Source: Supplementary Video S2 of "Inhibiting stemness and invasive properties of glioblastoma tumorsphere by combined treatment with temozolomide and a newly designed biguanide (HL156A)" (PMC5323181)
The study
The authors test a newly designed biguanide, HL156A, alone and combined with the chemotherapy drug temozolomide (TMZ), on tumorspheres grown from human glioblastoma, examining metabolism, stemness, behaviour in 3D matrix, and survival of mice carrying brain xenografts.

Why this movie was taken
It is part of a 3D collagen assay. A single spheroid of GSC11 cells (patient-derived glioblastoma tumorsphere line) stably expressing GFP is sandwiched in collagen I gel (4 mg/ml) in a microwell, with drugs mixed into the medium. Green is GFP and marks the tumour cells; no other marker is shown. This one is probably treated with HL156A (15 µM) plus TMZ (500 µM); a companion movie shows an untreated spheroid, and nothing in the frames says which is which. Single panel, confocal, one frame every 15 min; the printed clock runs from 0 to 72 h (the legend says 65 h). Scale bar 100 µm.

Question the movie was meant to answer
How do the cells of a spheroid behave in the surrounding collagen over about three days under this condition, and how does the area they cover compare with the starting spheroid?

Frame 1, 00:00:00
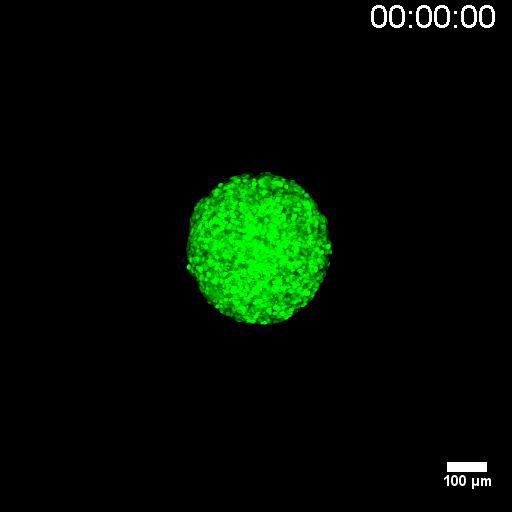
The GSC11 tumoursphere is a compact ball of glioblastoma stem-like cells held together by cell-cell adhesion and embedded in collagen I, a fibrous matrix the cells can grip through integrins. In other work, glioma cells leave such spheroids by extending protrusions, pulling on fibres and squeezing through or digesting the gel, which costs ATP for actomyosin and protrusion turnover. Biguanides generally inhibit mitochondrial complex I and lower that energy supply (PMC5302927), while TMZ alkylates DNA and usually kills or arrests cells only after they replicate. If this is the treated spheroid, which only the file order suggests, the assay asks whether both stresses together keep the cells from invading; the frames themselves do not identify the condition.

At the start, the cells have not entered the matrix. They form a nearly round mass about 360–380 µm across, with a sharp border, only one or two rounded cells bulging from its edge, and no protrusions or detached GFP-positive cells in the collagen. GFP is retained throughout, so most cells probably have intact membranes, although a core short of oxygen and nutrients, plausible at this size, cannot be judged from GFP alone. This outline is the baseline for later spread.

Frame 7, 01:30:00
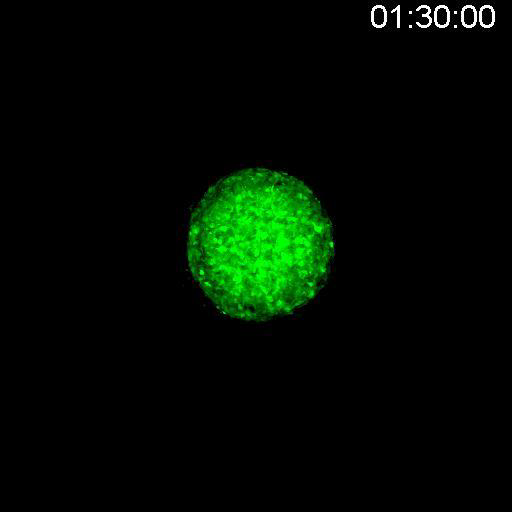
The spheroid's surface cells are losing their rounded form and settling into a smoother, tighter outer layer, but none has invaded. At the start they stood out as separate beads. Most of that beading is gone within the first 15 minutes, and by 1.5 h many rim cells look flattened or elongated along the surface, with a few brighter, rounded cells among them. Probably they are spreading on their neighbours and gripping collagen through integrins as actomyosin recovers from embedding, though a focus shift could contribute to so fast a change.

The rim also dims gradually relative to the centre. Thinner, flattened cells would give less GFP signal, but bleaching or a change in optical depth could too, so this is not evidence of death. The spheroid stays about 360–380 µm across, with no clear protrusions or escaped cells. TMZ killing would not be expected this early; a biguanide could already be slowing respiration, but the frames cannot show it.

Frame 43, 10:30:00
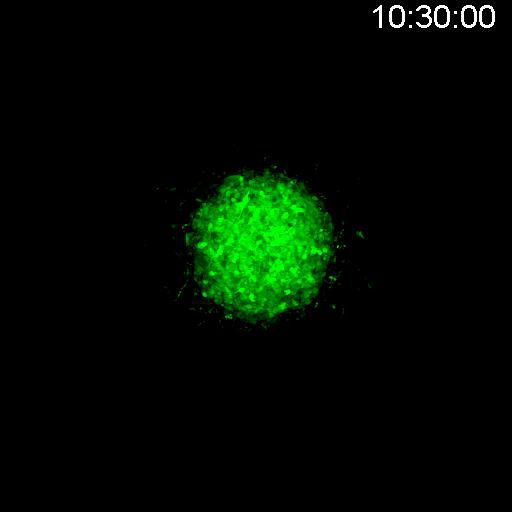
The spheroid's surface cells have begun probing the collagen, although most of the tumour mass stays put. The smooth rim was short-lived: it roughens from about 3 h, the first fine processes reach some 30–40 µm out at 3–3.75 h, and by 10.5 h sparse GFP-positive threads and specks surround most of the spheroid. Some lie roughly 70–80 µm out, and one thread at the lower flank is tens of micrometres long. Most are too thin or small to be whole cell bodies, so they are probably protrusions crossing the imaged depth, perhaps with some shed fragments; the brighter piece to the right could be a process tip or a small detached cell.

The cells therefore still seem able to drive actin-based extension and probably grip fibres, whether on respiration or glycolysis. Body translocation, which must also squeeze the nucleus through dense gel, is not yet clear. The core is unchanged or slightly narrower, so early spread comes from its edge, not from growth. This outgrowth does not identify the condition, since a treated spheroid could also probe before drug effects build up.

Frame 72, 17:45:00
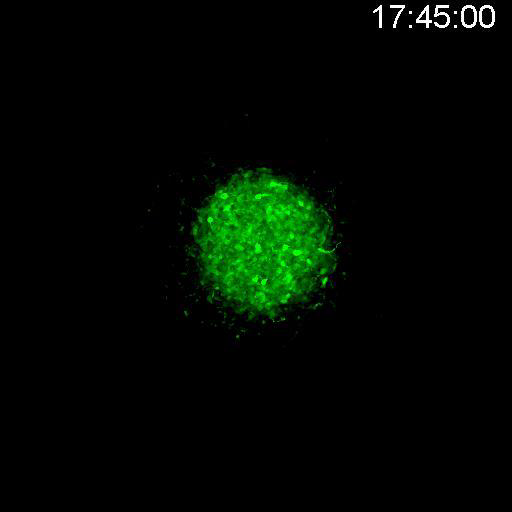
The spheroid's edge cells keep probing the collagen, but this does not become collective invasion. One cell on the right flank shows it best: a bright process recognisable from about 13–14 h persists at nearly the same place and by 17.75 h curves outward, roughly 50–60 µm long, with no cell body clearly following it. Elsewhere the specks and threads change from frame to frame, and the bright piece beyond the right edge is no longer there. Most lie no farther out than before, so protrusions probably extend and retract without enough traction, or matrix opening, to pull the nucleus through.

The main mass keeps its width while its GFP falls gradually, most obviously in the centre, leaving scattered rounded cells brighter than their neighbours. Bleaching could explain the dimming; reduced protein synthesis under energy stress is a possible alternative. The rounded cells could be dividing, detaching or dying. Stalled translocation would fit drug treatment, but slow early invasion through dense gel would look similar.

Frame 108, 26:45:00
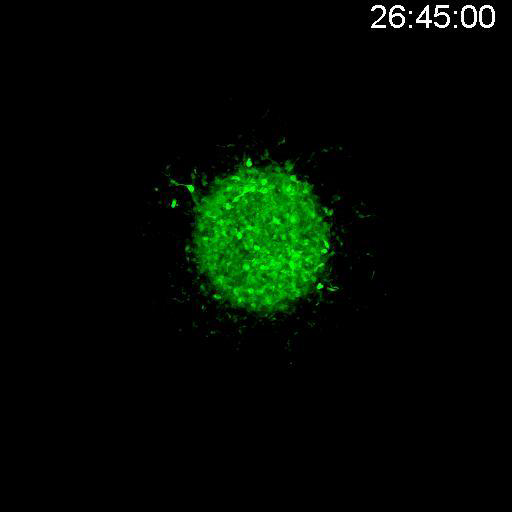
The first rim cells now move their bodies into the collagen, so translocation is no longer simply stalled. On the upper left, a rim cell sends a process straight outward at 18.5 h, pulls its body clear by about 21 h and lies some 50 µm out by 23.5 h, where it becomes compact. Just above it, a second cell seen at the edge at 25.25 h with an outward process lies just outside 1.5 h later, with a branched leading process and a thin trailing link to the spheroid. Its displacement of roughly 40–50 µm suggests saltatory migration: the process anchors, then actomyosin brings the nucleus forward.

An attempt on the right flank fails. Its curved process lengthens and forks at the tip by 23–23.5 h, then withdraws over the next hour, and no body follows.

Processes and small bodies outside the spheroid roughly double in number, the farthest about 115 µm out, yet the core has not widened, so covered area grows through sparse, individual invasion. Whatever the treatment, some cells still have enough energy to move; partial slowing by drug remains possible.

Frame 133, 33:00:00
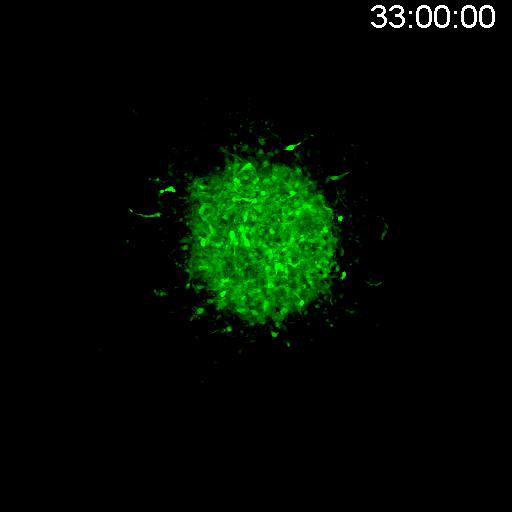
Single-cell invasion is now sustained, and the spheroid itself starts to loosen. The later of the two upper-left cells breaks its trailing link by about 28 h, then creeps outward at roughly 10 µm/h as it reshapes its processes, which supports true body translocation. A rim cell at the top elongates near 30 h, leaves within the next hour and moves some 80 µm by 33 h behind a leading process. The earlier left-hand cell stretches a long process outward from about 29.5 h, though its body advances less. Another spindle-shaped cell emerges at the upper right rim in the last half hour or so.

The main mass, steady until now, widens gradually by about 10%, and its border becomes ragged. Rim cells are probably pulling outward on collagen as contacts slacken; division or flattening could contribute. Enough ATP evidently remains for actomyosin work in these cells, but without the companion movie drug slowing cannot be judged.

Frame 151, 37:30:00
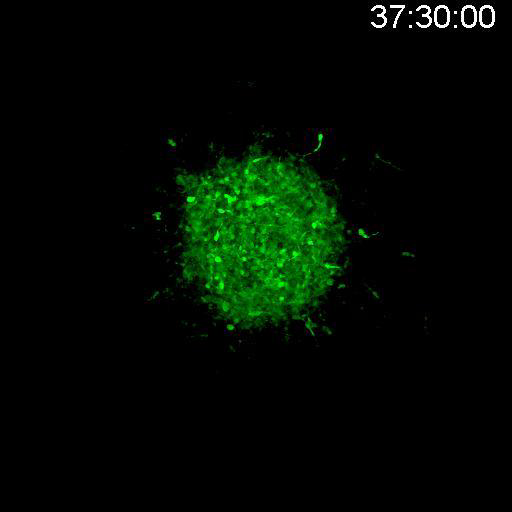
The invading cells move by advancing, pausing and repolarising, so invasion is a shifting balance of advance and return. The spindle-shaped cell at the upper right covers roughly 100 µm or more by about 36 h, then stalls and puts a thin process in a new direction. The top cell moves about 80 µm further and ends with a curved process pointing back toward the spheroid, either a stretched tail or a new leading edge. A right-flank cell sends a process out at 35.25 h, and its body is clear of the rim within the next hour or so.

On the left, the detached upper cell slides inward and probably rejoins or overlies the rim, while its neighbour retracts its long outer process without moving its body. Such turns probably reflect weak or blocked traction in dense collagen.

The farthest clear cell now lies about 170 µm out, while the core widens only slightly. Brighter rounded cells in the core could be dividing or dying; GFP cannot say which.

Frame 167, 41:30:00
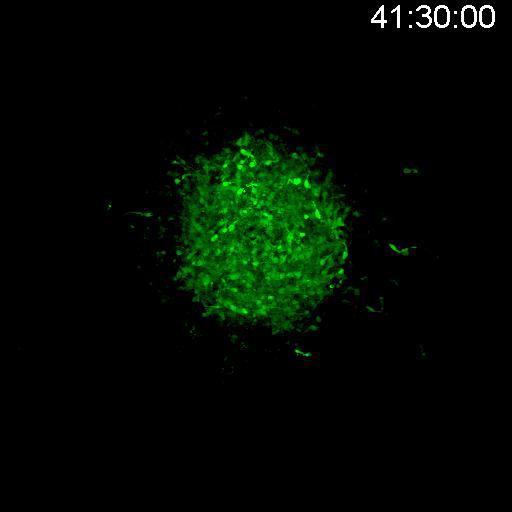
The cells at the rim are loosening into individual, outward-pointing spindles, while detached cells keep switching direction. By 41.5 h the right border is a fringe of elongated cells lying roughly radially, and the ragged main mass is slightly taller but barely wider. Integrin pulling probably orients these cells, since other spheroids that pull on collagen align its fibres radially (PMC4896628).

The top cell settles the earlier question: its inward process was a new leading edge. It travels body-behind-process back to the rim, close to 100 µm in under 3 h, and merges with or overlies the mass. The collagen track it opened on the way out may have eased its return.

Others advance in bursts. The right-flank cell goes out nearly 90 µm, fastest around 39 h, then stops against a fainter cell already in the gel, and the two stay in contact. A lower-rim cell probably exits by 38.25 h, then turns sideways. The left cell's body finally follows its process. The upper-right cell, now about 180 µm out, ends as two joined compact lobes, from squeezing or possibly division. ATP supply still supports fast motility in these few cells.

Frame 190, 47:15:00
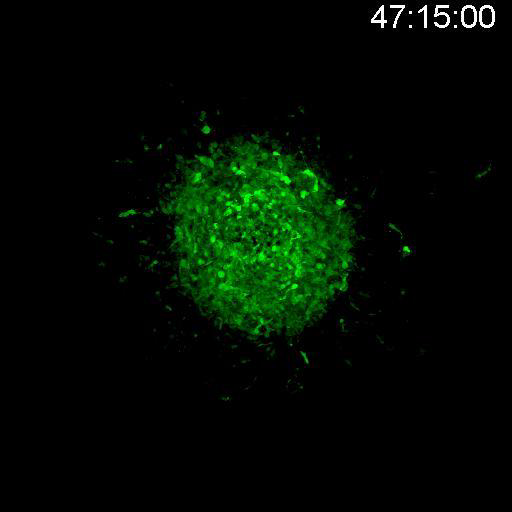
Invasion broadens over this interval: more cells enter the gel while the spheroid's centre begins to open into gaps. The upper-right pioneer resolves its two-lobed pause by stretching into a long, faint strand at 43.5–45 h, then regathers as a spindle roughly 330 µm from the rim. A faint piece visible behind it from 44 h stays near its old position, which fits a sister cell, a follower or a fragment left when the cell pulled free.

Rim cells leave on both sides near 44–44.5 h. On the right, a spindle-shaped cell pulls away and moves about 75 µm toward the right-flank cell, which withdraws its process and rounds up in place by about 45.5 h, perhaps for mitosis or in early death. On the left, another cell travels about 65 µm out and passes the older left cell, which pushes out to about 130 µm, then drifts back.

In the main mass, about 10% wider now, bright rounded cells gather above the centre and small GFP-free holes become distinct from about 46 h. Cell death, including delayed TMZ killing, could empty these spaces, but hypoxia in the core, cells pulling apart or a different optical depth could too.

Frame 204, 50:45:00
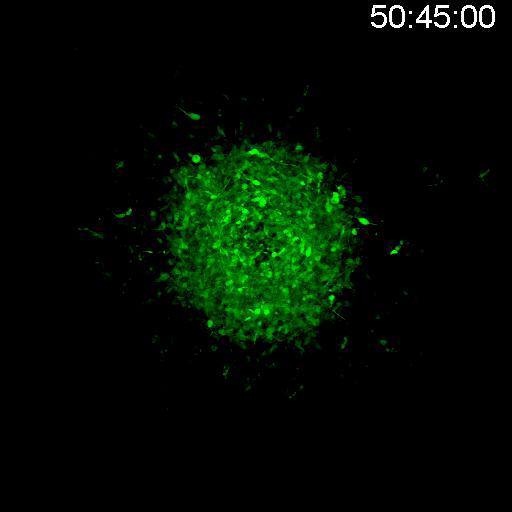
The spheroid keeps releasing single cells, while those already in the gel advance little. On the upper right flank, rim cells bunch from about 49 h. One points a process outward by 49.5 h and, within about an hour, pulls its body clear as a teardrop led by a thin process, leaving a rounded neighbour at the rim. This again fits actomyosin moving the nucleus after anchorage. At the upper left, a rounded outlying cell repolarises, creeps some 40 µm outward by 49.5 h, then holds still as its front process thins and lengthens. The far upper-right pioneer stalls.

Beyond the right edge, the rounded cell and its spindle-shaped neighbour converge into an irregular cluster that breaks into specks near 49.5 h; early death of one cell or crawling contact are both possible. Another rim cell stays round for about 3 h, longer than typical mitosis, so arrest or death is plausible.

The central gaps persist and reshape, with elongated cells beside them at 49–49.5 h, so cell rearrangement may contribute alongside death.

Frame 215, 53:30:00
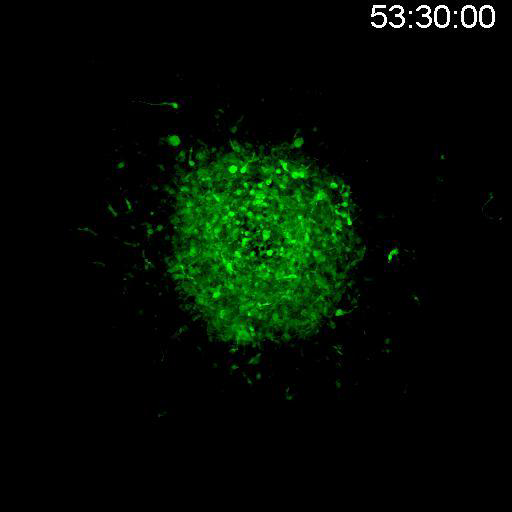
Escape from the spheroid is still reversible. The right-flank teardrop cell withdraws its leading process, becomes a sphere by 51.75 h and is by then linked to the mass by an elongated process pointing inward. From 52.25 h the body shifts back toward the rim along that link and becomes a two-lobed mass by 52.5 h, then a pair of joined arms. The link makes a return to the rim the simpler reading, probably by pulling on cells inside; rounding this brief would also fit mitosis, and the two lobes could be daughters or a neighbour.

At the upper left, a round rim cell moves some 70 µm, mostly after 52 h, keeping its rounded body, so its long rounding was not early death. The outlying cell beyond it advances about 40 µm while its process lengthens to 80 µm or more. Another rounded cell emerges at the top rim. The far pioneer thins into a faint, curved strand without clear outward progress.

The bright cell beyond the right edge stretches at 53 h, then shortens in place, so at least one member of that cluster survived. The mass barely widens, while rounded cells accumulate around its central gaps, compatible with mitosis, arrest or early death.

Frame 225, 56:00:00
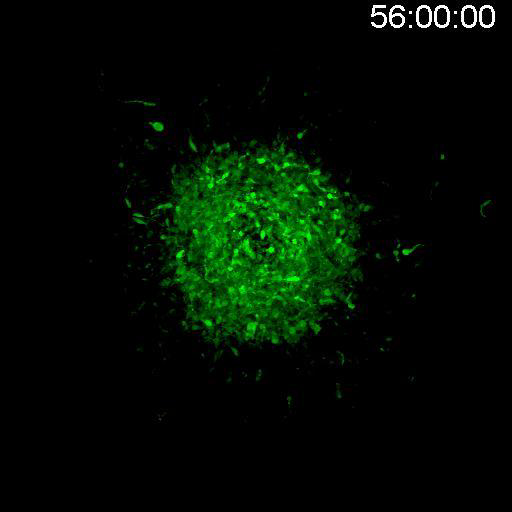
Individual invasion continues because cells already in the gel repolarise and resume moving, while the main mass hardly widens. At the upper left, the rounded cell creeps about 50 µm farther out, fairly steadily, keeping its plump body behind a short point. Its outer neighbour loses its distinct bright body by 54 h and, with its tip nearly fixed, draws its rear forward by a similar distance. This fits anchorage followed by rear contraction. A tapered rim cell emerges behind them, and a left-rim cell sends a branched process outward by about 55.25 h.

The bright cell beyond the right edge moves some 30 µm and forms a clear leading process, leaving bodies or fragments behind. The far pioneer thickens, still more than 300 µm from the rim, without advancing.

Several rounded cells in the upper mass give way to elongated ones, so at least some were probably not dying. The central gaps spread, from about 2% to nearly 5% of the middle of the spheroid, while the tissue around them stays filled; death or loosening remains possible.

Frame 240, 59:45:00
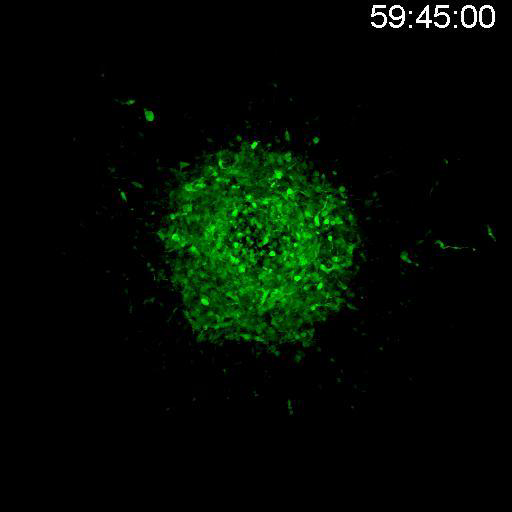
The cells already in the collagen keep moving by extend-and-contract cycles, while the spheroid's centre loosens and its outline does not widen. Beyond the right edge, the bright cell stretches and carries its body some 55 µm outward by about 57.25 h, holds as a compact body for roughly an hour from 58 h, then sends out a thin process about 70 µm long by 59.75 h. This again fits anchorage, rear contraction and a new probe. A piece it left behind has elongated into a spindle, so it is probably a living cell rather than the debris allowed earlier. The far pioneer resumes moving, about 70 µm, but mostly around the spheroid rather than away from it. At the upper left, the plump cell creeps outward about 30 µm, and its neighbour thins into a long strand near 58 h before regathering farther out.

In the core, gaps become more numerous around separate rounded cells. Death, including delayed TMZ or hypoxic killing, is plausible, but lost adhesion or emigration would also leave gaps.

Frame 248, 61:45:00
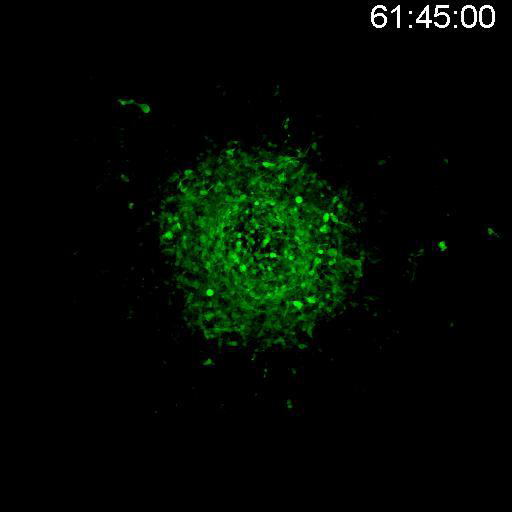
Invasion continues by trial and error, with the cells already in the gel making little net headway. Beyond the right edge, the bright cell draws its body up by a short step into the base of its long process, withdraws the rest by about 60.5 h and then stays compact and nearly fixed. The probe therefore gave some purchase, but the cell did not follow it to its end, perhaps for want of anchorage or of an opening for the nucleus. The spindle-shaped cell behind it fades to faint branching strands by 61.75 h; it may have thinned, left focus or died. The far pioneer stalls again. At the upper left, the plump cell edges about 20 µm outward and extends until it seems joined to its neighbour, perhaps following that cell's collagen track.

The mass keeps its width, but its cells stay active: left-rim cells send out processes, and a bright cell probably slides some 90 µm along the lower interior. One lower-left cell rounds up from about 60 h and remains a sphere, compatible with mitosis, arrest or early death. Central gaps enlarge quickly, from about 7% to 12% of the middle of the spheroid in 2 h, which suggests cells there are being lost or pulling apart.

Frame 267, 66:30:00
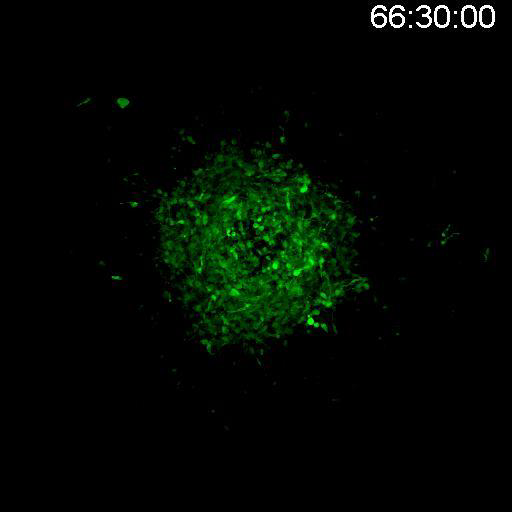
Invading cells continue to extend and contract through the gel, while the spheroid keeps its width and its centre opens further. At the upper left, the joined pair shortens by 64 h and then separates: the outer cell thins and moves roughly 95 µm ahead by 66.5 h, while the plump cell follows by about 40 µm and rounds up. Following an opened collagen track remains plausible.

Beyond the right edge, the bright cell stays compact until about 64.75 h, sends out a short process, forms two bright lobes at 65.5–66.25 h and by 66.5 h is a fainter, branched structure. Division, a change of shape or early fragmentation could each look like this. The far pioneer shifts around the spheroid without outward gain.

The lower-left sphere becomes irregular by 62.5 h, so its rounding was brief, compatible with mitosis. At the lower-right rim, a bright cell instead stays round from about 63.25 h as smaller rounded bodies gather beside it; arrest, death or clustering could explain this. Central gaps grow to about a sixth of the middle of the spheroid among rounded cells, while nearby cells elongate and branch.

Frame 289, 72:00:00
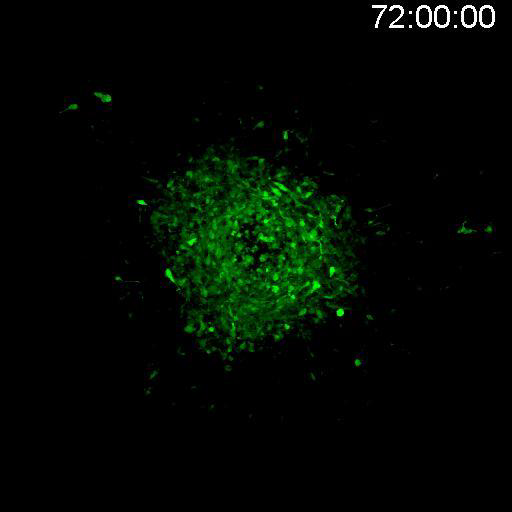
By 72 h the glioblastoma cells are still migrating as scattered individuals around a spheroid that has stopped widening. At the upper left, the plump cell creeps about 20 µm, extends a process roughly 40 µm long by 70.25 h, then draws its body forward a similar distance, another cycle of anchorage and rear contraction. Beyond the right edge, the beaded structure regains a bright, branched body and ends about 55 µm farther out, so fragmentation now looks unlikely. The far pioneer slides some 80 µm around the spheroid and meets it near 70–71 h; the two stay together to the end, whether by chance, attraction or a shared track.

At the lower right, one cell leaves the rim, covers about 100 µm by 70.25 h, then stops and rounds up. The bright cell nearby elongates at 68.25 h and becomes spherical again, so permanent arrest is less likely. Central gaps hold at about a sixth of the middle, compatible with death or loosening.

Overall, the main mass is about a third wider than at the start and covers roughly 1.7–1.8 times the area, while scattered cells lie 300–350 µm beyond it. Motility is not abolished; this movie alone cannot say whether drugs limit it.

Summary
GSC11 glioblastoma cells begin as a cohesive spheroid about 360–380 µm across, with no cells in the collagen. Rim cells smooth within about 1.5 h, and fine processes probe the gel from about 3–4 h. The first cell body leaves the rim at about 19–21 h, and others follow from 25 h. Individual invaders extend a process, probably anchor it through integrins, then bring the body forward; they also pause, turn, touch one another and sometimes return. From about 30 h the spheroid loosens, and by 41.5 h its right rim carries outward-pointing spindles. Distinct gaps open in the centre from about 46 h and spread, mostly between 56 and 66 h, to about a sixth of the middle of the spheroid, among motile and rounded cells. By 72 h the ragged mass spans roughly 500–530 µm, about a third wider than at the start, and scattered cells lie 300–350 µm beyond it.

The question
The cells invade mainly as scattered individuals while the parent mass loosens and spreads. The main mass keeps its starting area through 26:45, reaches about 1.6–1.7 times by 47:15 and 1.8–1.9 times near 56:00, then stops growing and ends at about 1.7–1.8 times when the threshold follows the falling GFP (1.5 times at a fixed one). An envelope around the farthest cells is about five times the starting area, but most of it is empty gel.

The companion spheroid behaves differently. It spreads as one cohesive mass with a short attached fringe, to about 2.2 times its area at 2 h, with very few separate pieces and, apart from a stationary speck, almost none more than 100 µm out; here some 50 pieces surround the mass at 72 h and about 17 lie beyond 100 µm. The legends say that untreated cells infiltrate dispersedly and that HL156A plus TMZ inhibits infiltration. By dispersal, this movie looks like the untreated description, so the file-order assignment may be swapped. If the file order is right, the treated mass expands less than the control but its cells scatter more. One spheroid per condition, at different starting sizes and brightness, cannot settle this, so no drug effect should be read from this movie.

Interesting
The central gaps could reflect hypoxic or drug-induced death, emigration or lost adhesion; I am confident they grow, not of their cause. The companion's centre empties too, and more strongly, so hollowing is not peculiar to this condition, and weaker signal from deep tissue may add to it. A live death dye, cleaved caspase-3, a hypoxia probe and full z-stacks would separate these.

Invasion is reversible. From about 37.5 to 40 h the top cell repolarises and returns nearly 100 µm to the rim, perhaps along the collagen track it opened or toward spheroid-derived cues. The return is clear, the guidance speculative. In other tumour cells, moving through random collagen needs actomyosin contractility to shift the nucleus, whereas stiff open tracks largely do not (PMC9110550), so the return should resist contractility inhibitors more than the outward trip if a track is used. Collagen reflection imaging and laser-cut tracks could test it too.

At the upper left, one cell leads and another follows from about 60 h, and on the right the far pioneer and a second cell meet near 70–71 h and stay together. Track sharing or cell–cell attraction is possible; confidence is low for two pairs. Tracking many pairs against randomised trajectories, with matrix imaging and a nuclear label, would test it and show whether such pairs are sisters.

